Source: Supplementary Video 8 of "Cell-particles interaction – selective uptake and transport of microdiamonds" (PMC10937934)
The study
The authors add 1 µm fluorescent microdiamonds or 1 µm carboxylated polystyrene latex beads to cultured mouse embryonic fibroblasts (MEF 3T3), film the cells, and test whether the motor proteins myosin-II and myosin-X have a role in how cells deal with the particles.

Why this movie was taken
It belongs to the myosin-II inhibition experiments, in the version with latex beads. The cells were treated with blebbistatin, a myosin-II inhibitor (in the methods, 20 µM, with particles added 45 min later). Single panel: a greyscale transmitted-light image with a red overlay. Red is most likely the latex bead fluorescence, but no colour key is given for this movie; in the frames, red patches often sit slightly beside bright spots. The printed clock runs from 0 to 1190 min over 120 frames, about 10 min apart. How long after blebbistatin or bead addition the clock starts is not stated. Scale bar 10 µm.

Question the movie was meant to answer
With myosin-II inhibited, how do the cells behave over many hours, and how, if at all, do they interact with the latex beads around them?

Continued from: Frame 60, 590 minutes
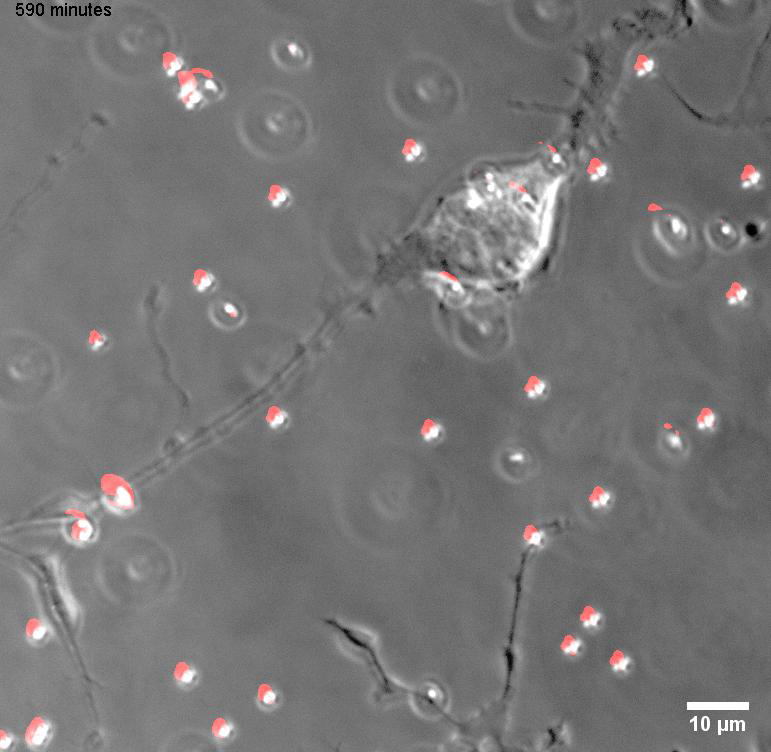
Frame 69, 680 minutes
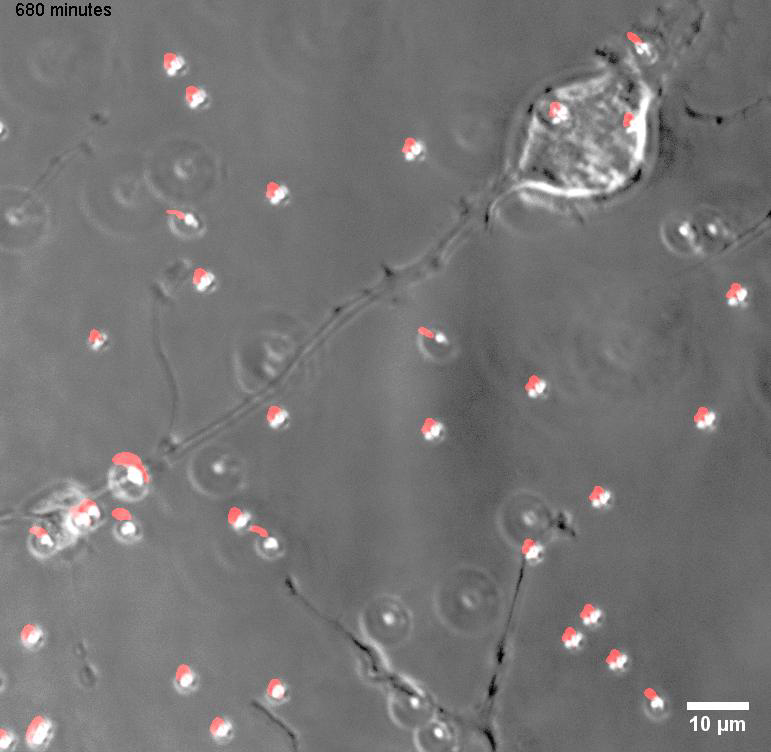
The fibroblast ends its stall and resumes the reversed direction, its body travelling about 20 µm, roughly half of it after 660 minutes. The front process first thins to a strand by 620 minutes, then ruffles and spikes rebuild a sheet at the body's apex from 640, probably by actin assembly. The opposing rear sheet narrows back to a tail, so one end has temporarily won the tug-of-war. The tail's distal hold persists, stretching the tail from roughly 63 to nearly 80 µm. Retraction is not abolished: the left neighbour's long descending process collapses into a compact mass around beads.

The advancing front gathers settled beads. One that had not moved since 150 minutes leaves its place at 630 as the cell edge reaches it; a bead then sits about 2 µm away on that edge, probably the same one. Another, beside the front process since 40 minutes, is shifted 2–3 µm by 600 as the process narrows, is drawn onto the new sheet at 650, slips rearward, and by 680 moves forward with the cell. This fits gripping by the sheet followed by rearward surface flow. Two further beads travel with the body. Capture is therefore repeated, but uptake remains unproven. The lower cell's tip bead shifts about 2 µm toward that cell after 660, perhaps the first hint of pulling.

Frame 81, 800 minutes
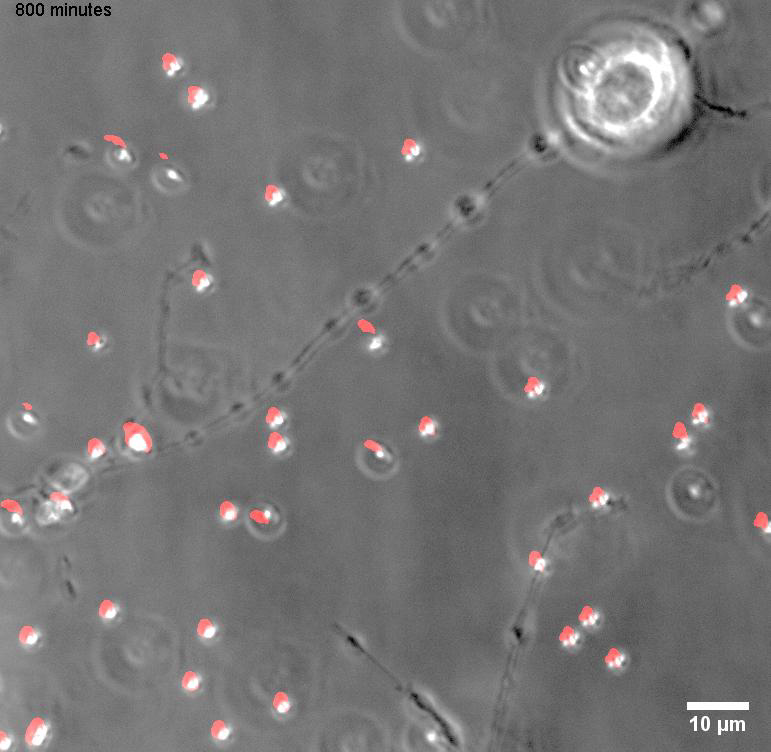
The fibroblast stops crawling and rounds up. The body first advances some 10–13 µm by 720 minutes, spreading a brief ruffled sheet at its rear around 700–710, then draws in its edges, becoming a smooth, strongly refractile ball about 20 µm across by 770–800. Entry into mitosis is a good candidate, but no chromosomes or spindle are resolved, and detachment or injury could look similar. In other cells, osmotic pressure and cortical myosin-II drive mitotic rounding, so residual activity or pressure may suffice here. If this is mitosis, blebbistatin should hinder cytokinesis.

The tail survives at roughly 80 µm, thinning into regularly spaced swellings from 770 minutes, probably membrane pearling under tension. The shorter process opposite also persists, so rounding does not free these anchors.

At least one bead stays with the rounded body; its ringed image at 800 suits attachment high on the surface. A bead cluster shifts about 7 µm along the tail by 720, then partly back. The lower cell's hooked process reaches a second bead without reeling it in, while its other process retracts about 10 µm. Uptake remains unproven.

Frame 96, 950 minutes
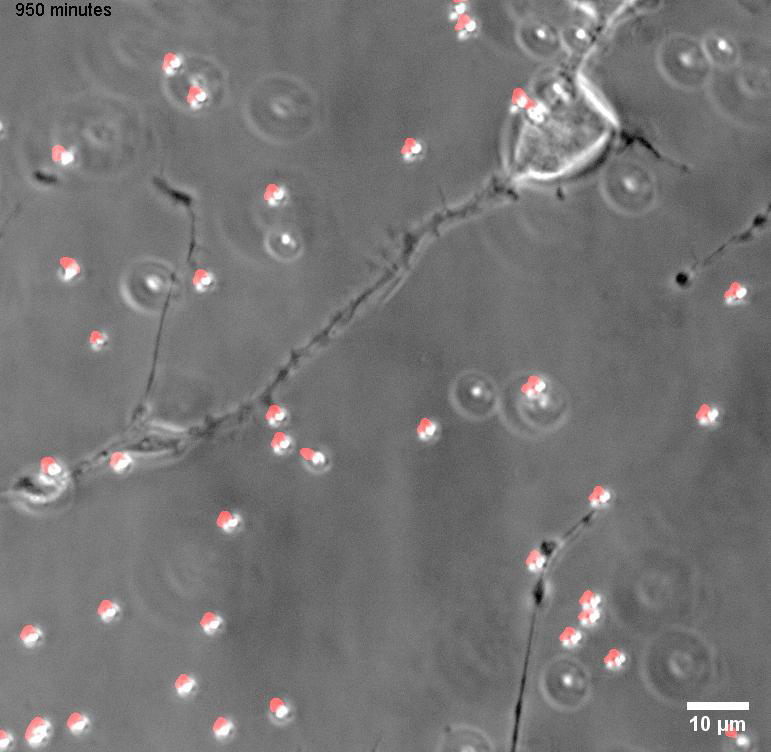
The fibroblast was in mitosis: by 820 minutes it pinches into a figure eight, and by 850 two daughters are re-spreading, joined at a narrow waist. I expected blebbistatin to hinder cytokinesis, but the furrow ingresses promptly. Residual or recovered myosin-II activity could explain this. Daughters pulling apart through adhesions may also help: in a mechanical model, traction alone can start a furrow (PMC3343096). In human fibroblasts given blebbistatin some cells fail to divide while others complete cytokinesis (PMC554097), so ingression here need not mean success. A strand still runs from the lower daughter toward its sister at 950, and final abscission is not shown.

The lower daughter inherits the old tail and uses it as a track, moving about 9 µm along it after 880. The tail loses its pearls by 850, then thickens and grows spikes, probably as cytoplasm and actin assembly return.

A bright bead cluster apparently shifts 20 µm along the tail toward the daughter between 850 and 880, most of it in the last 10 minutes, then is gone by 900, suggesting transport followed by release, if it is one cluster. Bead signal overlies both daughters at different times, so bound or internalised beads may be shared out, but uptake remains unproven.

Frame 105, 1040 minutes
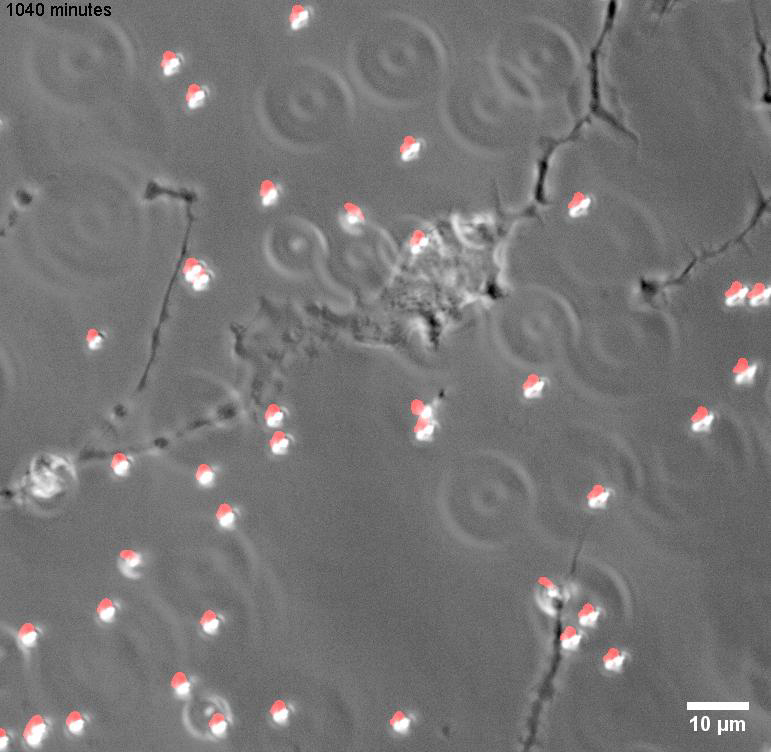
The lower daughter breaks into fast migration by repeating its mother's sequence: sheet first, body second. A ruffle appears at the tail base at 960 minutes and spreads down the old tail while the body barely moves. After 1000 the body follows, covering nearly 30 µm by 1040 and flattening into the sheet as its bright edges fade. Actin assembly probably drives this. Detachment still lags: the link toward its sister is drawn into a thin, branched tail about 40 µm long within view, with the old flank process left as a side branch. Abscission remains unresolved.

The daughter's beads part ways. One appears outside the departing cell by 1020 and is gone by 1040, so it was probably only surface-bound; another apparently rides along, bound or internalised.

The lower cell's process draws back from its settled tip bead by 1040, leaving it in place. The second bead shifts about 5 µm toward that cell, possibly carried by the retracting process. Uptake remains unproven.

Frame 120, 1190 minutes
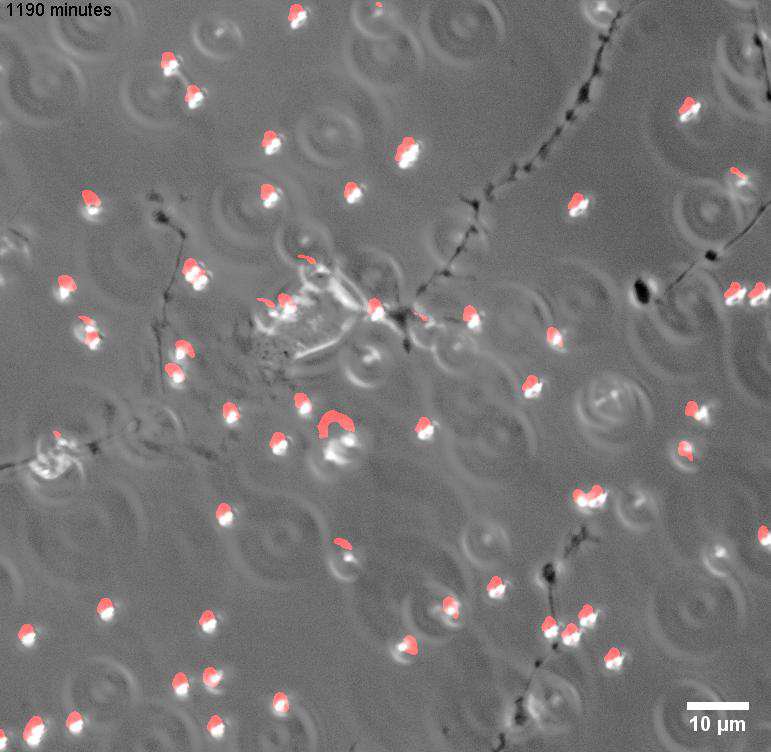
The daughter hesitates between two fronts, then continues along the old tail. At 1060 minutes a ruffled sheet spreads back along the link toward its sister, but it is gone by 1090. The opposite front persists, and after 1120 the body moves roughly 17 µm that way. Actin-driven protrusion probably supplies both fronts, with weak contractility suppressing neither. The rear link stretches from about 40 to 60 µm within view and turns beaded, so detachment still lags; abscission stays unresolved.

One bead rides over 20 µm with the body, bound or internalised. From 1120 another apparently shifts about 13 µm as the rear moves, fitting surface binding. A bead settled beside the tail since 490 leaves its place at 1100 as the daughter's front process shifts across it, and by 1190 lies 6–7 µm away, while the bead next to it stays; the process probably dragged it. A body spike meets a settled bead, withdraws by 1140 and leaves it.

The lower cell's process keeps shortening until about 1070, and its bead moves some 5 µm back with the retreating tip. When the process then regrows past it, the bead stays put, so process retraction explains this movement well. Overall, under blebbistatin these cells crawl, divide and gather some beads, but release tails poorly; uptake is never demonstrated.

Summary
A fibroblast moves by actin-driven protrusion, adhesion and myosin-II contraction of its rear. With myosin-II presumably inhibited, protrusion persisted here while detachment lagged. The main cell crawled away from an anchored tail, which grew from about 25 µm at 0 minutes to about 110 µm by 300, partly because its tip also crept outward. Competing sheets formed and collapsed, and some small attachments did release. From about 330 minutes the cell reversed along its own tail, drawing out a new one behind it. It backed up between 520 and 590, then resumed by 680. It rounded up by 770–800, pinched in two by 820, and had two re-spreading daughters by 850; complete separation was not shown. The lower daughter followed the inherited tail, covering nearly 30 µm between 1000 and 1040, and ended with a beaded rear link about 60 µm long within view. Several long-settled beads were picked up or displaced when an active edge reached them, while others were touched and left behind.

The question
The movie answers partly. The behaviour is clear: these cells keep crawling, reversing and dividing for nearly 20 hours, but leave long, branched tails (150, 400, 680 and 1190 minutes). They also capture some beads. One, fixed from 310 to 390 minutes, was met by the cell edge and travelled about 12 µm with the body by 440; another, beside the tail since 40 minutes, was drawn onto the front sheet at 650 and carried on. Contact often failed: beads at the flank (150–200) and under a body spike (1100–1140) stayed put. Uptake is unresolved, because this view cannot separate beads inside from beads on top, and ten-minute gaps blur identity. In the paper's untreated latex-bead movie, a cell keeps a broad body and short tail over four hours, and its second blebbistatin movie again shows long branched processes. That fits a drug effect on shape, but single cells filmed for different times cannot show whether the drug changes bead capture.

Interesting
First, the main cell's furrow ingressed promptly despite the drug. Blebbistatin may have lost activity, or traction between daughters may have helped. In the second blebbistatin movie a cell also pinches into two joined bodies by 60 minutes, but these apparently merge again at 300–310, so furrowing there did not secure division. I am confident of the furrowing, not of its cause or of final separation. Fresh drug, a phospho-myosin light chain stain plus a contractility assay, and abscission markers would test this.

Second, beads apparently moved toward the cell body along thin processes (240–400 and 440–520 minutes), and captured beads lagged behind the advancing body. Rearward actin flow or another motor, possibly myosin-X, could carry them. Process retraction explains the lower cell's bead (1040–1070) well enough. My confidence is moderate. Faster imaging with labelled actin, myosin-X knockdown and an outside-only bead stain would separate binding, transport and uptake.

Third, both mother and daughter reused the old tail as a track, sending a sheet along it before the body followed (400–520 and 960–1040 minutes). Retained adhesions or deposited matrix could guide them. The pattern is clear, but two related cases are few. Paxillin and fibronectin imaging, with laser cutting of tails, would test it.

